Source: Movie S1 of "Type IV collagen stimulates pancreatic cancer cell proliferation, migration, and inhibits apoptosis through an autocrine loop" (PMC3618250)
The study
The authors examine type IV collagen made by human pancreatic cancer cells themselves, and test what it does to the cells by lowering its production with siRNA and by blocking integrin receptors or their binding sites on the collagen.

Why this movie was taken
It compares two cultures in a wound-healing assay. The cells are CFPAC-1, a human pancreatic ductal adenocarcinoma line. Left panel, labelled "Control-transfected cells": siRNA that targets no known human gene. Right panel, labelled "α1-transfected cells": a pool of three siRNAs against COL4A1, which encodes the α1 chain of type IV collagen (the label does not mean integrin α1). Standardized cell-free gaps 0.9 mm wide were made in a 24-well wound assay plate, with serum in the medium. Imaging is time-lapse differential interference contrast, without fluorescent markers. The methods give one picture every 10 min; no clock or scale bar is seen in the supplied frames, and the total duration is not stated.

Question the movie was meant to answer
Does lowering type IV collagen production change how the cells migrate in the wound assay, and if so, how?

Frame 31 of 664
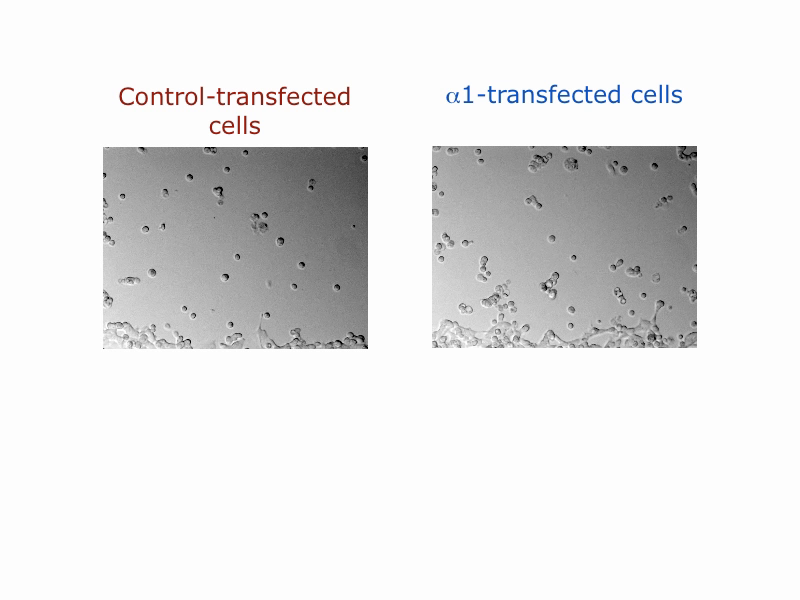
CFPAC-1 cells are epithelial carcinoma cells that move by pushing out actin-driven lamellipodia, gripping the substrate through integrins and pulling the rear forward, while cadherin junctions can hold neighbours together as a sheet. From other work, two α1 chains and one α2 chain of type IV collagen assemble inside the cell into a trimer (PMC4438069), which is secreted and can be bound by integrins such as α1β1 and α2β1. A tumour cell that makes its own collagen IV could therefore supply its own adhesion and migration cue. COL4A1 siRNA should limit new trimers, but it leaves protein already deposited, and serum supplies other ligands such as fibronectin and vitronectin. Those may be poor substitutes here: in adhesion assays CFPAC cells attached only weakly to moderately to fibronectin and little to vitronectin (PMC2361410). The experiment asks whether the cells still advance normally with less of their own collagen.

At this early stage both gaps are largely open, with one margin in view along the bottom of each field. Both margins are ragged mixtures of rounded and flattened cells. The control margin sends out one tapered protrusion; in the knockdown, a cell body sits out in the gap, joined to its margin by a thin stalk. The knockdown cells can therefore still attach and spread. The round, refractile cells scattered in the gaps, more clustered in the knockdown culture, are probably loosely attached or dying cells left from seeding; they do not yet show migration. The nearer margins start at similar positions, which makes their later advance comparable; the opposite control margin is still out of view.

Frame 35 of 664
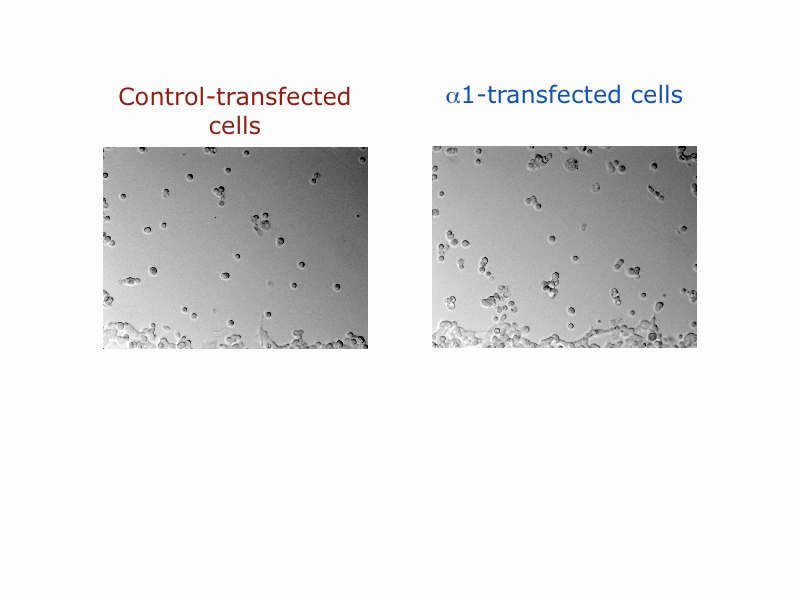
Neither margin has advanced measurably over this short interval, so the leading cells are still establishing adhesion and no effect of COL4A1 knockdown on migration can be read yet. The control cell with the tapered protrusion keeps it extended at nearly the same length while its body stays put. That protrusion is probably held by integrin adhesions at its tip, without enough contraction or rear release to carry the cell forward. At the knockdown margin, the cell on the thin stalk rounds up and comes free of it, staying where it is in the gap while a short stub remains on the margin. Tension along the stalk, or loss of the last contact with a neighbour, would break such a link; this is one cell and says nothing yet about the treatment.

Most rounded control cells in the gap hold their positions, so they are probably resting on or weakly bound to the substrate. In the knockdown gap, several cells and small clusters shift or turn, and a few faint bodies appear away from the margin. These moves lack visible lamellipodia and fit passive drift of loosely held cells better than crawling. Weaker adhesion from reduced collagen IV is possible, but uneven seeding or medium movement could explain it too.

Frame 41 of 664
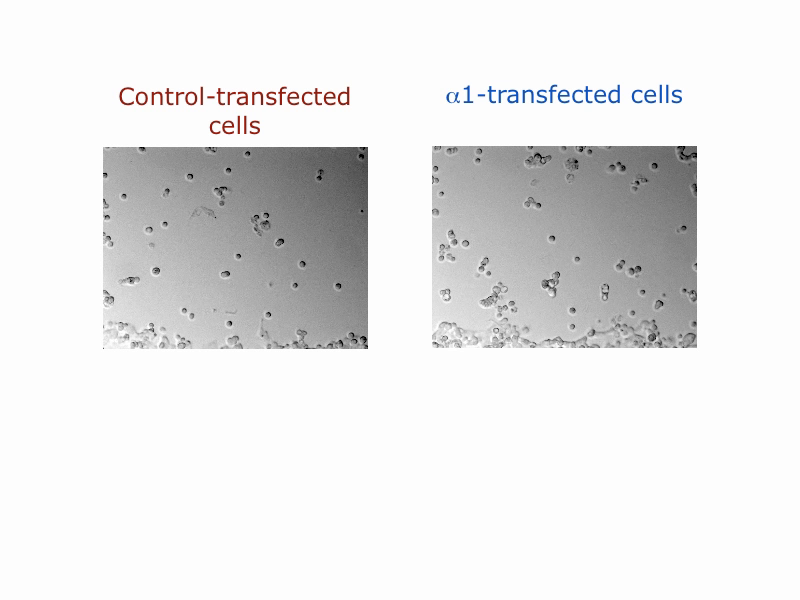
Cells at both margins are still probing the gap without committing to migration: protrusions come and go, but neither front gains ground. In the knockdown culture the stub of the broken stalk withdraws into the margin, and the freed cell stays rounded out in the gap. The control cell's protrusion persists but looks shorter and blunter, so the firm tip anchorage I suggested earlier was probably only temporary. Retraction is expected when new adhesions fail to mature or when actomyosin contraction exceeds their grip. Because both cultures show some of it, it cannot be assigned to reduced collagen IV.

In the knockdown gap, a chain of cells folds into a compact group and a neighbouring pair pivots, while many single cells stay put. This fits weakly held cells swinging about their contacts, without visible lamellipodia. Thin, faint material now also appears in the control gap, away from the margin, and is probably drifting debris. Loose, mobile material is therefore not unique to the knockdown, which weakens it as a sign of an adhesion defect.

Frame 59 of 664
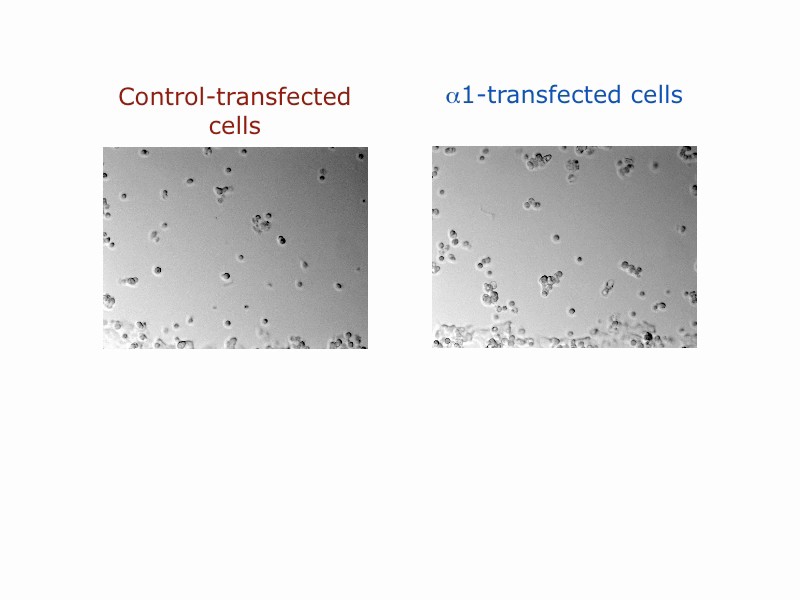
Neither front shows clear net advance yet, because the cells keep reshaping their edges without their bodies following. The control margin no longer shows its tapered protrusion, so that contact did not mature into forward traction. The knockdown margin keeps a thin, flattened edge, while a few cells beside it loosen and push slightly outward. The COL4A1-knockdown cells can therefore still spread, probably using serum ligands or collagen deposited earlier.

The clearest change is among the rounded knockdown cells in the gap, which pull into tighter groups. An elongated group near the margin draws together into a compact ball, and two nearby sets of cells become one short row. Cadherin adhesion among touching cells would explain this, though weaker grip on the substrate could also favour it. A small refractile cluster nearby does not join them; it leaves its place and probably drifts toward the field edge. A faint strand also drifts steadily away from the margin, showing passive transport in the medium. Uneven seeding still makes this weak evidence for a collagen IV effect.

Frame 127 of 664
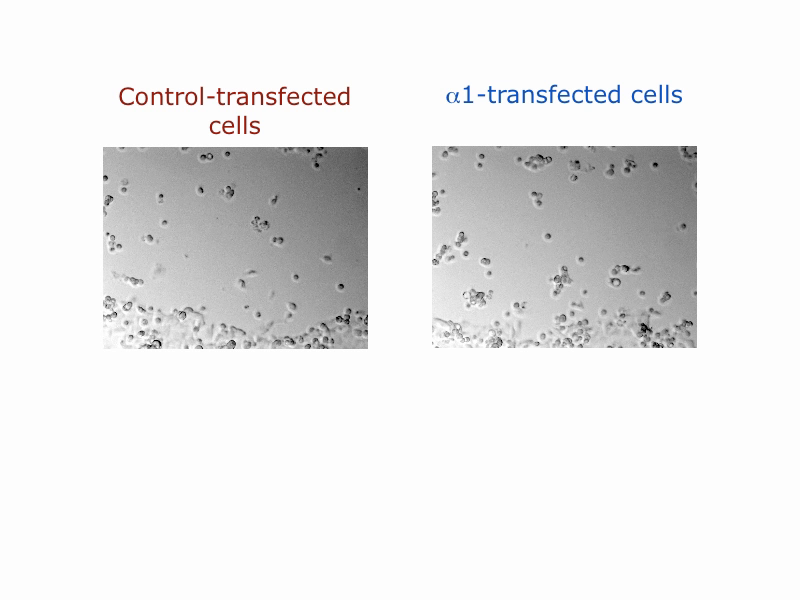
The control cells have begun net migration: their margin, mostly scattered cells along the field edge before, gradually becomes a nearly continuous, thicker band that moves a short way into the gap. Flattened cells lie among rounded ones along this front, so lamellipodial traction is probably now pulling bodies forward while junctions keep neighbours together. Proliferation may add cells too.

The COL4A1-knockdown margin gains less ground, although its cells still extend slender processes and more rounded cells gather along it. This is the first hint of a difference, consistent with less self-made collagen IV for integrins to grip, but the gap between cultures is still small.

Away from the margins, several control cells become elongated or flattened. Most knockdown cells remain rounded in clusters; one single cell lengthens and then rounds up again, as if its adhesions failed to hold. Such spreading suggests that some gap cells are viable, not just the loose or dying remnants I proposed earlier.

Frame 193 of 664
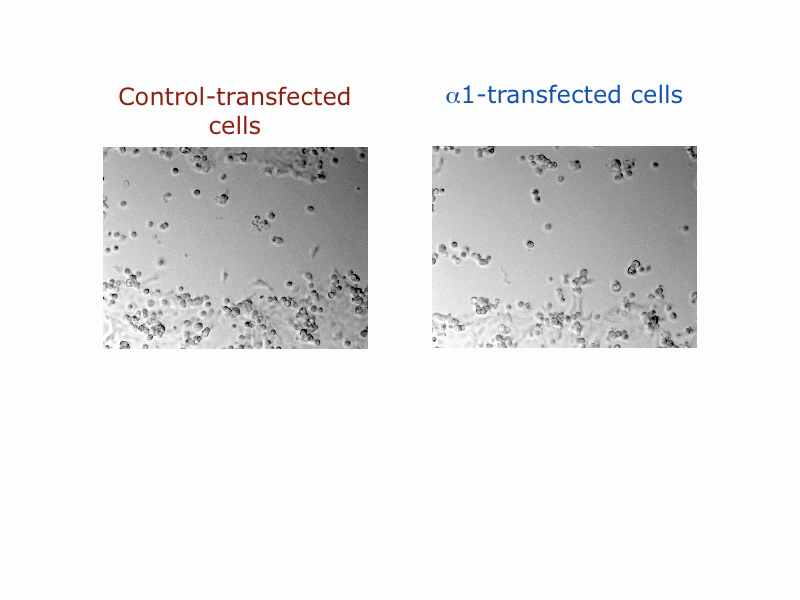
The control cells now close the gap as a collective. Their margin advances steadily as a broad flattened layer, with rounded cells lying among or on it, and joins isolated cells just ahead. A second flattened sheet enters from the opposite side, so I was wrong to treat the gap as having one margin in view. Sustained advance from both sides suggests that lamellipodial grip now yields traction and junctions pass the pull to followers; division may add cells.

The COL4A1-knockdown margin also moves, spreading up to nearby clusters, but it gains less ground, and no comparable sheet appears opposite. This strengthens the earlier hint: less self-made collagen IV probably slows advance without abolishing it, as serum ligands or remaining collagen could support some movement. Lower cell number or different gap framing could contribute.

Single control cells lengthen, turn and relocate without lasting direction, while the sheet advances persistently. Some knockdown cells also elongate, so spreading itself is not lost.

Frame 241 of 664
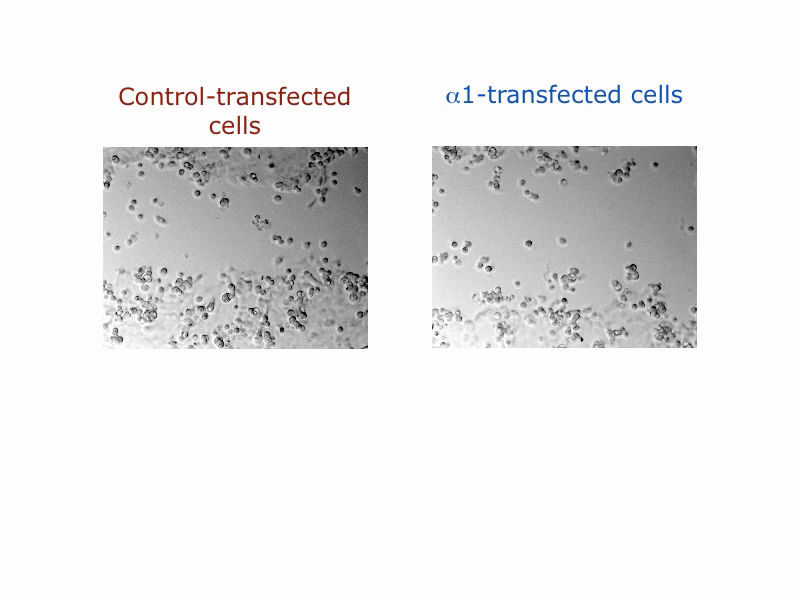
The control cells keep closing the gap from both sides, and their two sheets are now clearly nearer each other. The nearer margin gains ground gradually and absorbs elongated cells that had been just ahead of it, while the opposite sheet thickens and sends spread cells beyond its edge. Rounded cells lie throughout the advancing layer. Some are probably resting on it and carried along, and others could be rounding for division, though I cannot follow a division here.

The COL4A1-knockdown cells still extend flattened edges and slender processes, but their margin advances little. More cells now enter from the opposite side, mainly as rounded clusters and short rows rather than a broad sheet. Cell–cell cohesion therefore persists, while sustained traction is probably weaker with less self-made collagen IV. The widening difference supports slower migration, but fewer attached or dividing cells could also contribute.

In the control gap, a central cluster barely moves as the sheets approach, so drift of the medium cannot explain their advance.

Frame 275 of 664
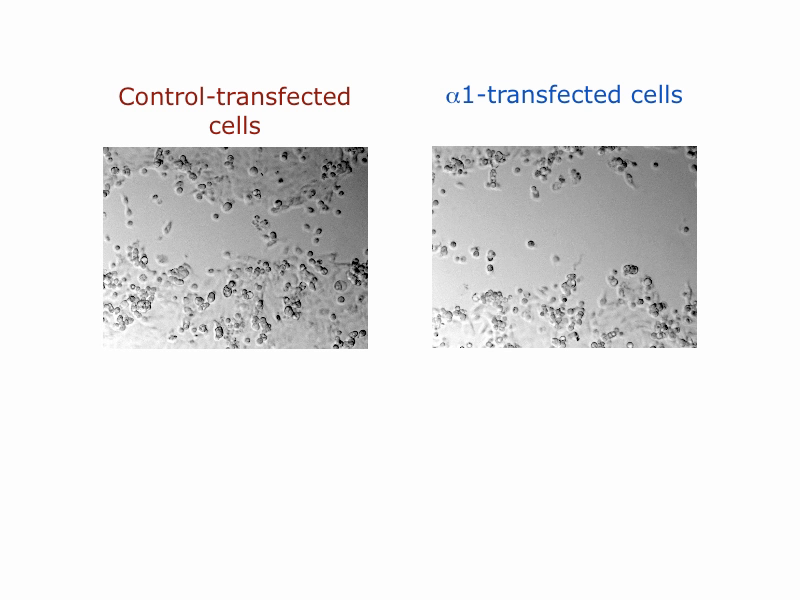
The control cells keep closing the gap, and the two sheets now contribute about equally: the opposite flattened layer pushes steadily inward, led by spread and elongated cells, and the nearer sheet comes to meet it at a similar speed. Probably leaders on both sides have established traction and junctions draw followers along, though division could add cells. Single control cells in the gap stretch and turn, and a short row beside the central cluster gathers into an elongated group. The cluster itself stays put, so spreading and grip differ among cells even without knockdown.

The COL4A1-knockdown cells fill in behind their front more than they advance it, moving at roughly a third of the control speed or less. Flattened cells reach a rounded cluster that had sat just ahead. The slender strand beside another cluster is not a protrusion of it: the same strand has been drifting slowly across the gap for some time and is only passing, so it is probably shed material. Opposite, a few cells elongate and edge inward, one of them tapering out of a cluster, but still form no broad sheet. Spreading therefore survives; converting it into sustained collective movement seems weaker, consistent with less self-made collagen IV, although lower cell density remains an alternative.

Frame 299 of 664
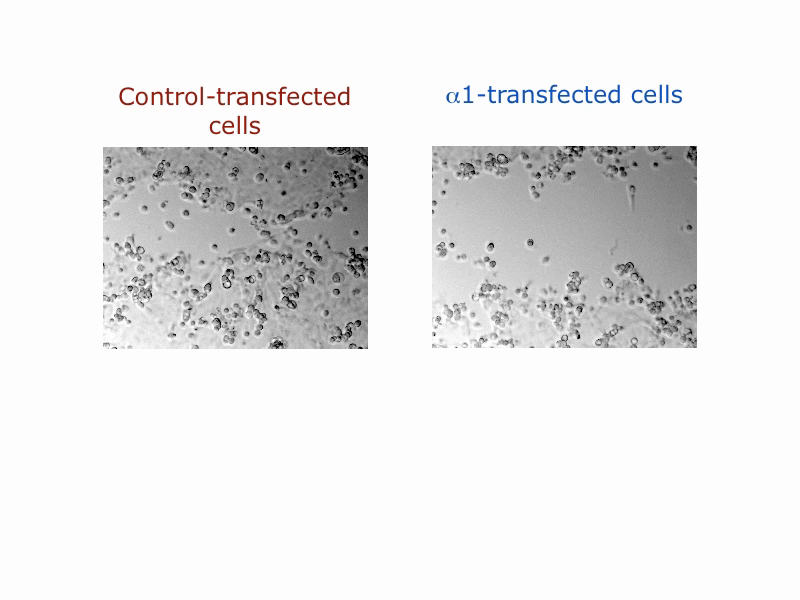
The control cells have begun to join their two sheets. The opposing flattened layers reach each other around the central cluster and leave a continuous bridge, with a wide opening still on one side and a smaller pocket on the other. The cluster hardly moved, so the sheets came to it, and its cells may now serve as a stepping stone. New cadherin contacts probably form where the fronts touch, though they cannot be seen here. In the wide opening, two elongated single cells shorten and round up, so spreading by isolated cells is reversible even with normal collagen IV production.

The COL4A1-knockdown gap stays wide open, with little gain by either margin. One cell from the opposite side leaves its cluster and draws out into a long, tapered shape pointing into the gap, so individual motility survives without a sheet following. The loose strand keeps drifting across the gap, which confirms that it belongs to no cell there. The contrast in closure still supports weaker collective advance, with lower cell density unresolved.

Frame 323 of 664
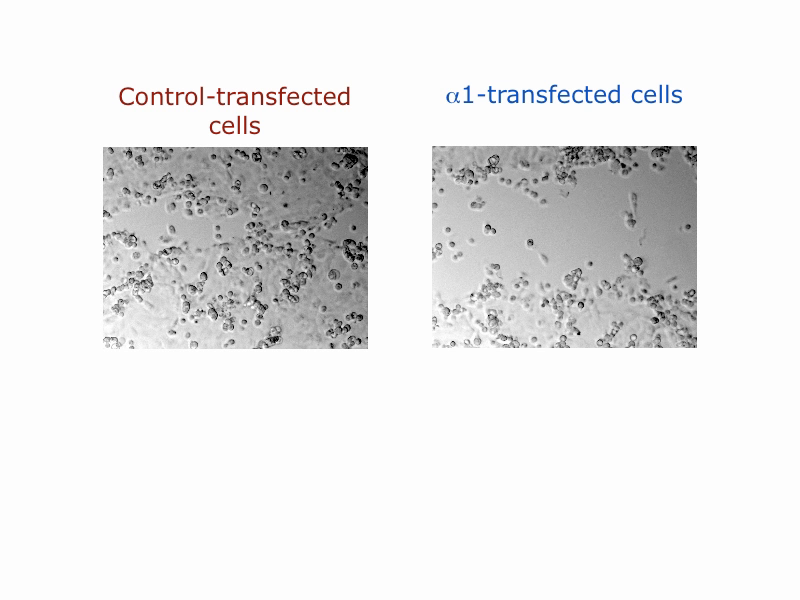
The control cells are turning their first bridge into a broader joined sheet. Around the central cluster, flattened layers and rows of rounded cells fill the space between the fronts, leaving a shrinking pocket on one side and a smaller one on the other. Both sheets keep coming in at similar speed, overtaking single cells that lay ahead of them. Those cells stay nearly in place, so the sheets probably incorporate or pass them by their own traction, with division possibly adding cells.

The COL4A1-knockdown gap remains wide, but both margins now move inward faster than before, at roughly half the control speed or somewhat less. Opposite, a thin flattened layer has become visible on one side of the field, with rounded clusters along its edge, so a sheet is following there; elsewhere the margin is still clusters and single cells. The tapered single cell keeps its body in place with its process pointing into the gap, while two rounded cells appear abruptly at the tip. They had not been nearby, so they probably drifted in and stuck, and the cell itself did not travel along its process. Reduced collagen IV therefore seems to slow collective closure without abolishing it; lower cell density is still an alternative.

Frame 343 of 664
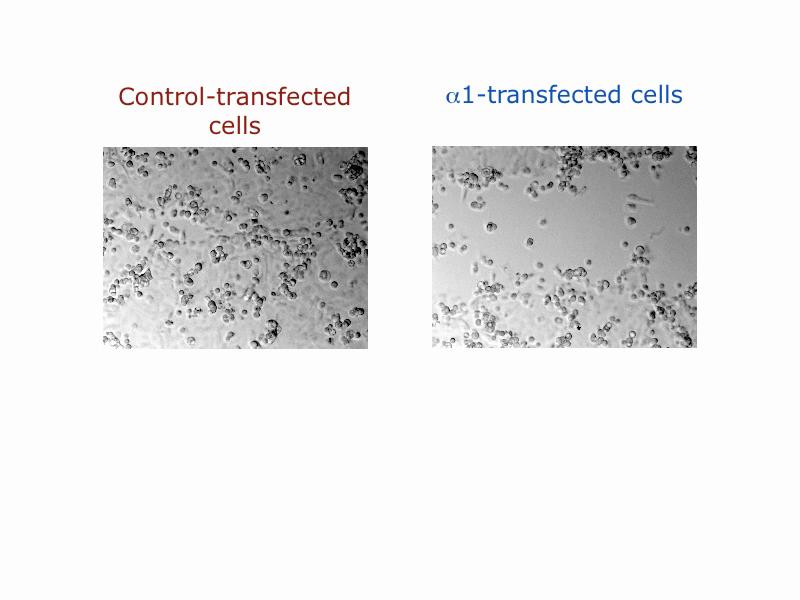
The control cells have all but closed the wound. The smaller pocket is now covered, and the larger one shrinks steadily to a narrow remnant as flattened cells move in from both sides. Single cells in this remnant lengthen as the fronts arrive, so they are probably spreading and joining the layer. Rounded cells still lie along the seam. The joined sheet stays together without either front pulling back, as expected if new junctions hold, although they cannot be seen here.

The COL4A1-knockdown gap is still open across about a quarter of the field height, but both margins keep moving in. A cluster at the nearer margin reaches a little farther, and the flattened layer opposite becomes plainer between its clusters, so collective spreading there is delayed rather than lost. The tapered cell in the gap withdraws its process from the two rounded cells and then sends one out sideways. It has thus changed polarity without moving far, as a cell lacking a firm directional cue would. Another single cell appears to lengthen, shift and round up again.

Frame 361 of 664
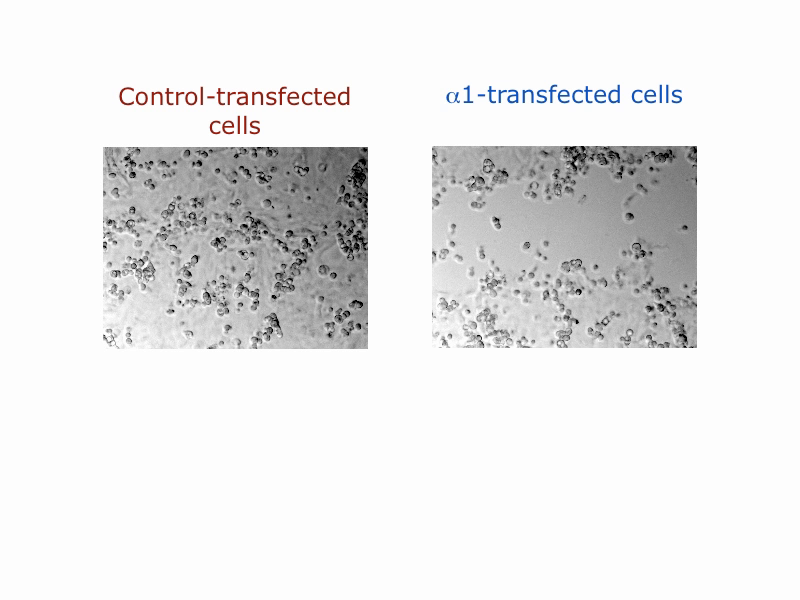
The control cells finish closing the wound: flattened cells cover the last pocket, and the elongated cells that stood in it can no longer be told apart from the layer. Meeting does not stop the sheets at once. Rounded cells on both sides keep moving toward the seam at nearly the pre-contact speed, while those at the seam itself hardly travel, so cells crowd there. Contact inhibition of locomotion, known from other cells, could halt the touching edges, but cells farther back are probably still pulling or pushing inward; the rounded cells are likely carried by the layer beneath.

The COL4A1-knockdown gap stays wide, but both margins creep inward. At the nearer margin, flattened cells spread around the foremost clusters; opposite, a thin layer becomes easier to see between the rounded cells. This supports delayed rather than lost sheet spreading, perhaps on serum ligands or residual collagen IV. One small body in the gap changes from compact to elongated and lobed. Lobes could be made out in it earlier, so it is probably two or three cells in contact rearranging, more likely than a division. Lower cell density remains an alternative explanation for the delay.

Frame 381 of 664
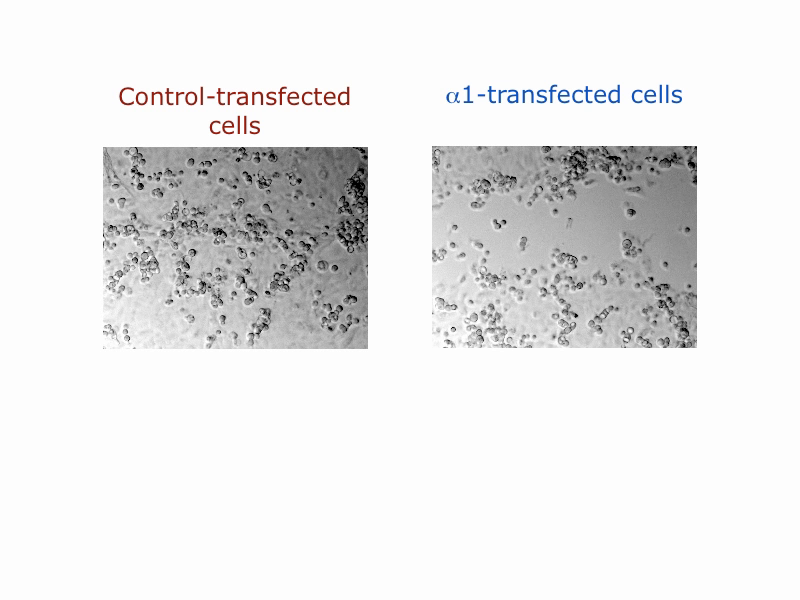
The closed control layer holds together, and its two halves still flow toward the seam, now more slowly on the nearer side. The seam stays put while rounded cells pile up along it and clusters compact, most clearly the large group at one end. Probably the layer beneath carries them and is being compressed where the halves meet. Thin, nearly parallel lines become distinct in one corner of the layer. They are probably folds or stretched cell borders, suggesting that actomyosin tension is carried through a joined sheet, though matrix strands are also possible.

The COL4A1-knockdown cells gain ground from both sides: the margins move in at a little more than one half of the control's speed before it closed, and the bare strip narrows by about a third. Opposite, rounded cells gather into tighter rows and clumps as they advance; the nearer margin carries its foremost clusters forward. Sustained collective traction is thus returning or building late, consistent with slowed rather than blocked migration under reduced collagen IV. The small lobed body in the gap is now clearly three cells in contact. Its neighbour lengthens but hardly travels.

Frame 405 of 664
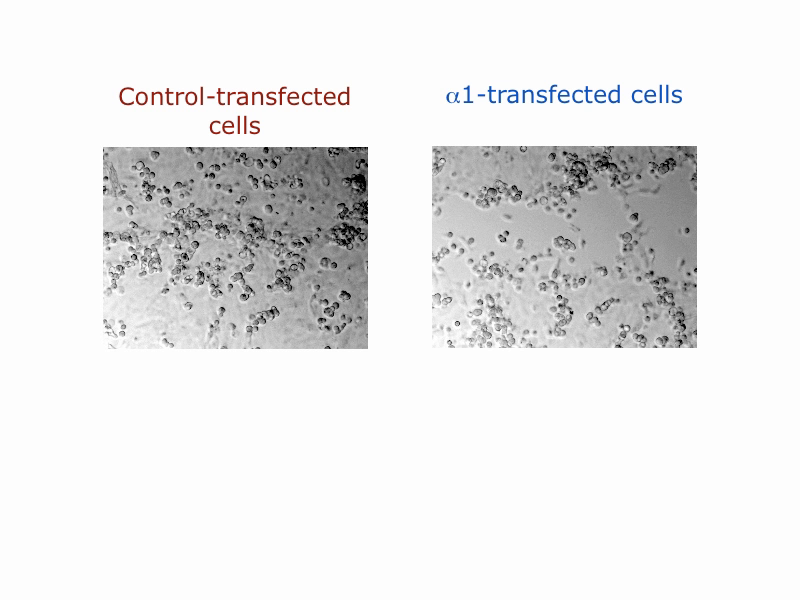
The COL4A1-knockdown cells close in from both sides faster than before, so their closure is delayed rather than blocked. The opposite margin moves steadily inward: its rounded clusters shift forward with the thin spread layer around them, and one elongated cell leaves this edge and travels into the gap. From the nearer margin, a compact cluster advances as a unit, which suggests traction shared through cell–cell contacts. Toward one side, elongated cells and a loose file of bodies narrow the opening, but no continuous bridge is clear. The speed has risen gradually over several intervals, with no sudden start, which fits slow accumulation of residual collagen IV, serum-ligand adhesion, waning siRNA or growing cell number. The three-cell group also shifts, away from the advancing opposite front, without visible spreading; crawling and passive displacement remain possible.

The closed control layer keeps its seam, and its flow toward the seam is dying down, as expected when crowding and contact on all sides leave cells less room to move. The lines in its corner remain as a narrow, tapered bundle carried along with the layer, so they belong to the tissue or its matrix; whether they bear tension is unknown.

